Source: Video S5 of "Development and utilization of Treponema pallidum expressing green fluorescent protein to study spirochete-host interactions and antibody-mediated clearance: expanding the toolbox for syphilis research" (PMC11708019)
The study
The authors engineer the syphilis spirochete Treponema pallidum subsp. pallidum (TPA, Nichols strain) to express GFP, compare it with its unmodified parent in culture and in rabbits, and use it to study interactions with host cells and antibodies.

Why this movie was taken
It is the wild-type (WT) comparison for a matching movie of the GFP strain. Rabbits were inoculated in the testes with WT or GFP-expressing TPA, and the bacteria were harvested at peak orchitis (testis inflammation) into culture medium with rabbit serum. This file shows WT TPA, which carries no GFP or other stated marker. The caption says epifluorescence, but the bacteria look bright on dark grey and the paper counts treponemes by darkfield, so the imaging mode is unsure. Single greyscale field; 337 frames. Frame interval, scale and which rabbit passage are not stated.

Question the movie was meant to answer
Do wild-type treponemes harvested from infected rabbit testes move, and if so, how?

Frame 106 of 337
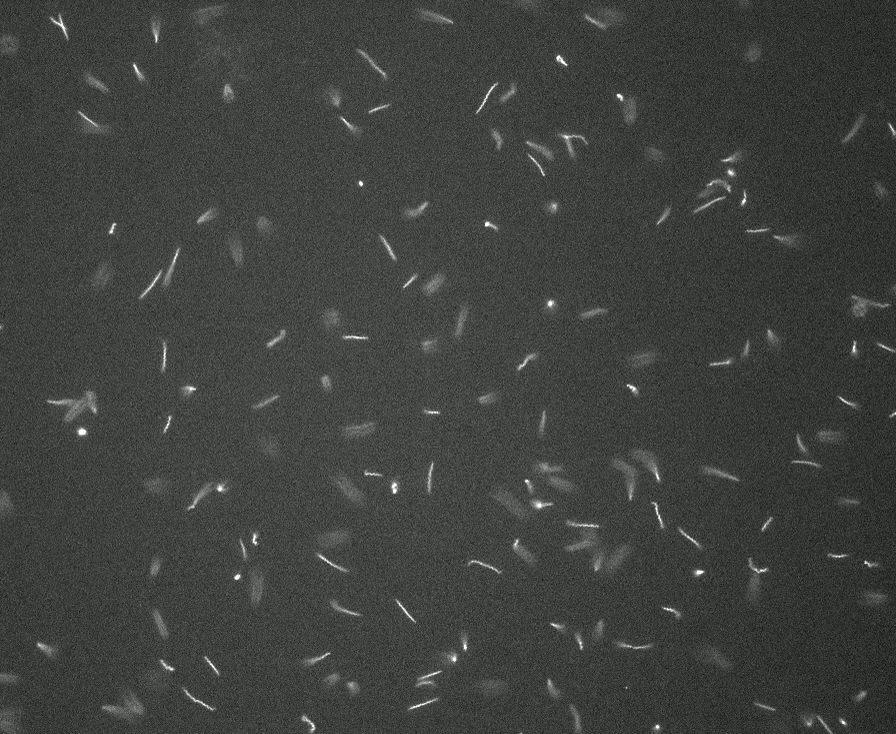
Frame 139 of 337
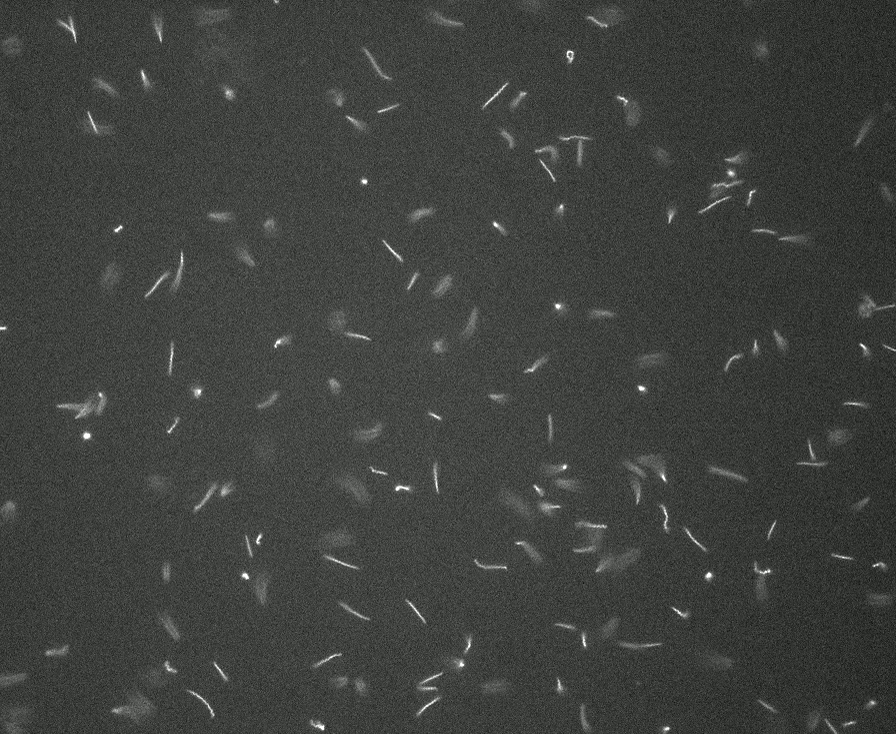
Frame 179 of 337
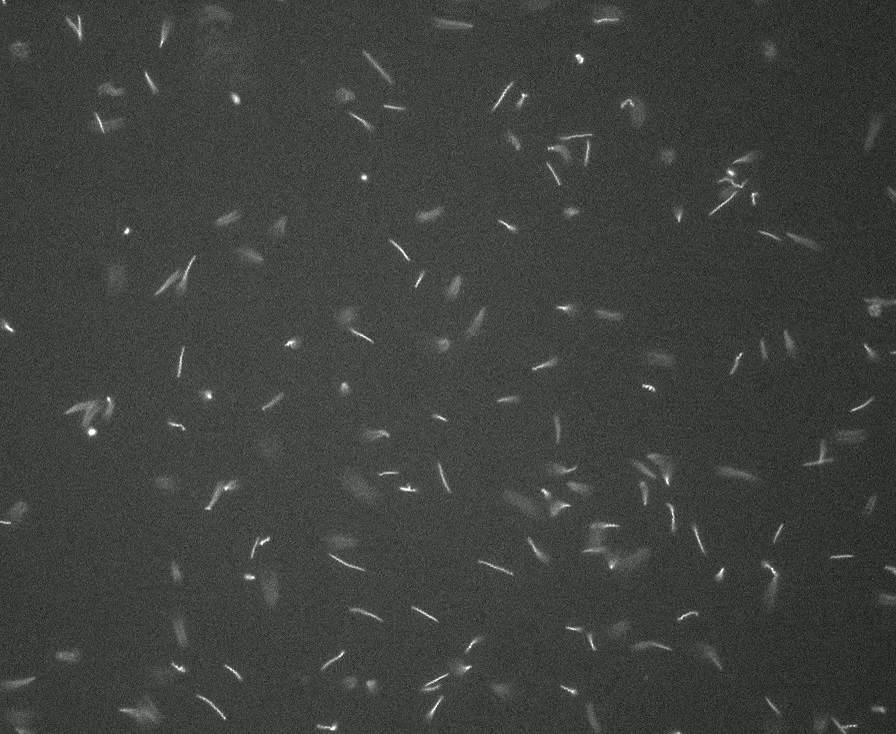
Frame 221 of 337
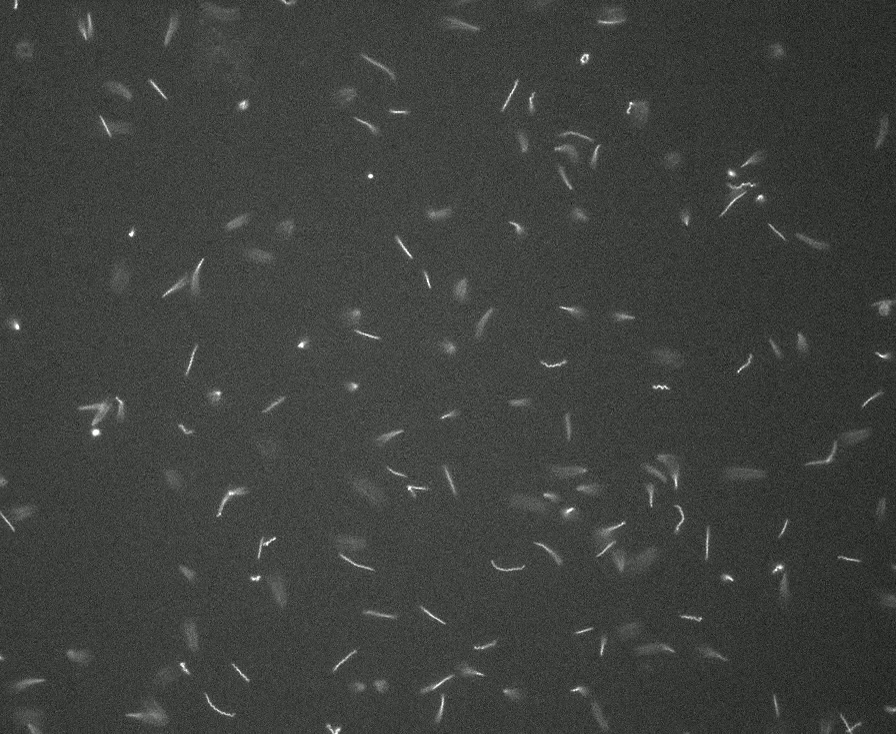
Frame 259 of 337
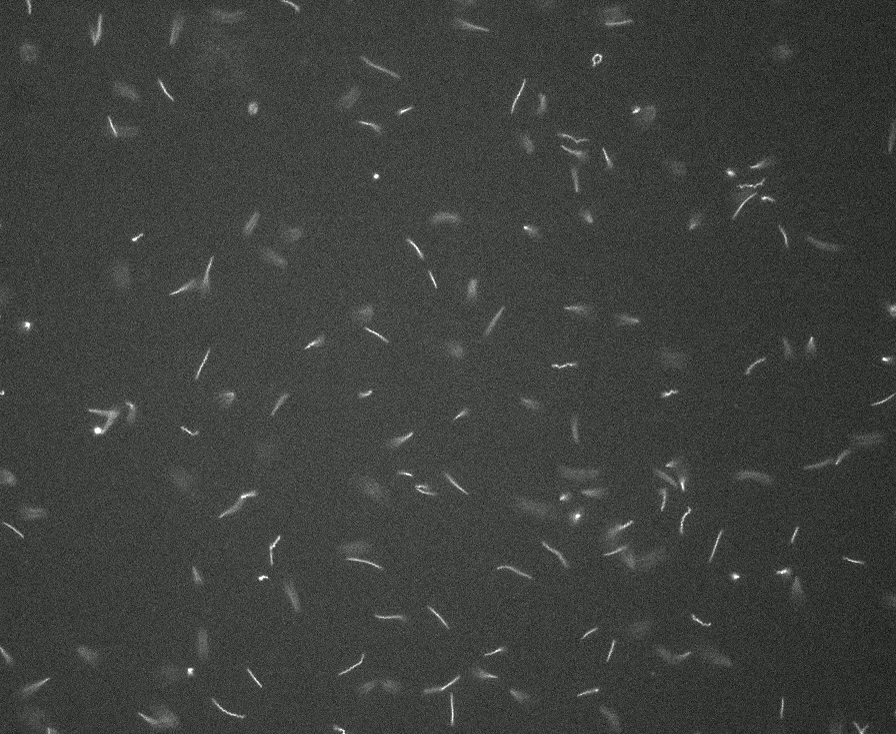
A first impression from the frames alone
One cell repeatedly alternates between opposite bends, sometimes through an S. Frames: the cell shows an arch at 106, a shallow S near 116-125, a hooked sag near 139, a sag again near 173, an arch near 202, a U at 221, an arch at 250-259, a sag at 279-289, an arch at 317 and a sag at 337. The notes put the sags about 40-65 frames apart. Neighbours bend on other schedules, so a common flow does not explain it. Established: flagella turn in the periplasm from both poles. Inference: this may be a slow cycle set by switching or imbalance of polar torque, occurring without travel. Slow rolling of a permanently curved, non-planar body is the main rival.

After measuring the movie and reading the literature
One syphilis bacterium flexes back and forth
One drifting syphilis bacterium bends one way and then the other about five times, each traceable bend starting at the same end, which fits active flexing better than a rigid bent rod rolling over, though no dead-cell control exists to prove it.

Spirochetes move by turning flagella that lie inside the cell envelope, which bends or rolls the whole body. What is untested comes first: there are no dead or uncoupled cells, no depth data and no known frame interval, so the power source and the proposed polar torque imbalance cannot be checked here.

The first reader's observation is in the pixels. I traced the cell's midline in all 337 frames and saw the same arches, S shapes and sags by eye. There are five arches and five full sags, with another sag starting at the end. Gaps between like bends run from 38 to 90 frames and no single period stands out, so it is a loose cycle. It is also not unique: 13 of 52 tracked cells reverse their bend at least four times.

The trace adds an order. In 11 of 11 matched switches the right half changes before the left; three early left switches had no match. The shape completes 4.7 net turns, but makes no steady progress in the first 60 frames. Surrogate tests range from strong (0 of 20,000) to moderate (p=0.011), and no third of the movie is significant alone.

The main rival is a rigid bent cell rolling over. When bent, the ends come 2.6 px closer at equal mean contour length, and this holds in 6 of 6 switches. Rolling about the body line gives at most 0.9 px. Rolling about a skewed axis can copy the lengths in 11 of 900 models, but those require the cell to turn by 57-61 degrees between straight phases, whereas it spans 15. Flexing is favoured; rotation combined with flexing is not excluded, and thermal bending was not simulated. The cell drifts with the field and bends independently of four neighbours.

This is close to known behaviour: flexing, bending and axial rotation already serve as signs of live T. pallidum. The source paper reports motility without such a measurement in the parts read. In the rabbit-derived GFP movie, 0 of 24 tracked cells reversed four times, so it was not repeated in an independent movie.

A separate point matters to users of the file. Video S5, captioned wild type from rabbit testes, and Video S2, captioned kanR, are the same recording as deposited. This cell's strain and source are therefore uncertain, and the two files are not independent comparisons.

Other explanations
1. Rigid rolling of a curved, possibly chiral body, about 15%. For: it also gives sign changes, S shapes and a travelling pattern, and chiral models can hold contour length constant. In pure geometry 11 of 900 models with a skewed or tilted axis match the length pattern, 43 under a looser criterion. Against: those 11 models require the cell to point 57-61 degrees differently in successive straight phases; the observed straight-phase directions span 15 degrees (-10 to -25). The angle of the 32 looser matches was not checked, nor were models outside the grid.
2. Thermal bending of a soft or damaged cell, about 15%. For: irregular timing; 41 of 52 tracks show no directional cycling at p<0.05; directional evidence depends on basis. Against: 11 of 11 ordered switches. Not simulated; no stiffness verified.
3. Flow or drift, about 3%. Against: four neighbours uncorrelated.
4. Tracing, focus or encoding artefact, about 2%. Against: visible by eye; separately encoded S2 copy gives r=0.99.

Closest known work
Nearest: PMC6338379 (passages opened). Darkfield video of live T. pallidum; viability judged by axial rotation, flexing, bending and translation; one platelet-tethered cell alternates between coiling with 2.68 Hz rotation and another state. Same organism and behaviours. Left as new: a midline trace of one free cell, with the order in which the ends bend.
PMC7225975 (review, passages opened): periplasmic flagella deform or roll the body; same-direction rotation at both ends prevents swimming or twists the body; T. denticola cannot swim without polymer. Supplies a possible mechanism only.
PMC12413778 (passages opened): live T. pallidum rotates and advances early, later wavy or flattened with less motion.
PMC13720188 (passages opened): crawling, reversals and single-pole attachment on host cells; differs in host contact.

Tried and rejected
A clock-like cycle: spectral peak p=0.18. Common flow. Constant contour length as proof against rolling: withdrawn, chiral rolling allows it. End-to-end shortening as proof on its own: weakened, since skewed rolling can copy it; heading was then needed. Uniqueness of this cell: rejected, 13 of 52 tracks reverse repeatedly. Directional cycling across the field: 11 of 52 at p<0.05 and 4 of 52 at p<0.005, signs mixed. S2 as a repeat: same recording. Repeat in S4: 0 of 24. Simulated contours run about 1-4 px longer than the measured 39.4 px, so absolute simulated values are approximate.

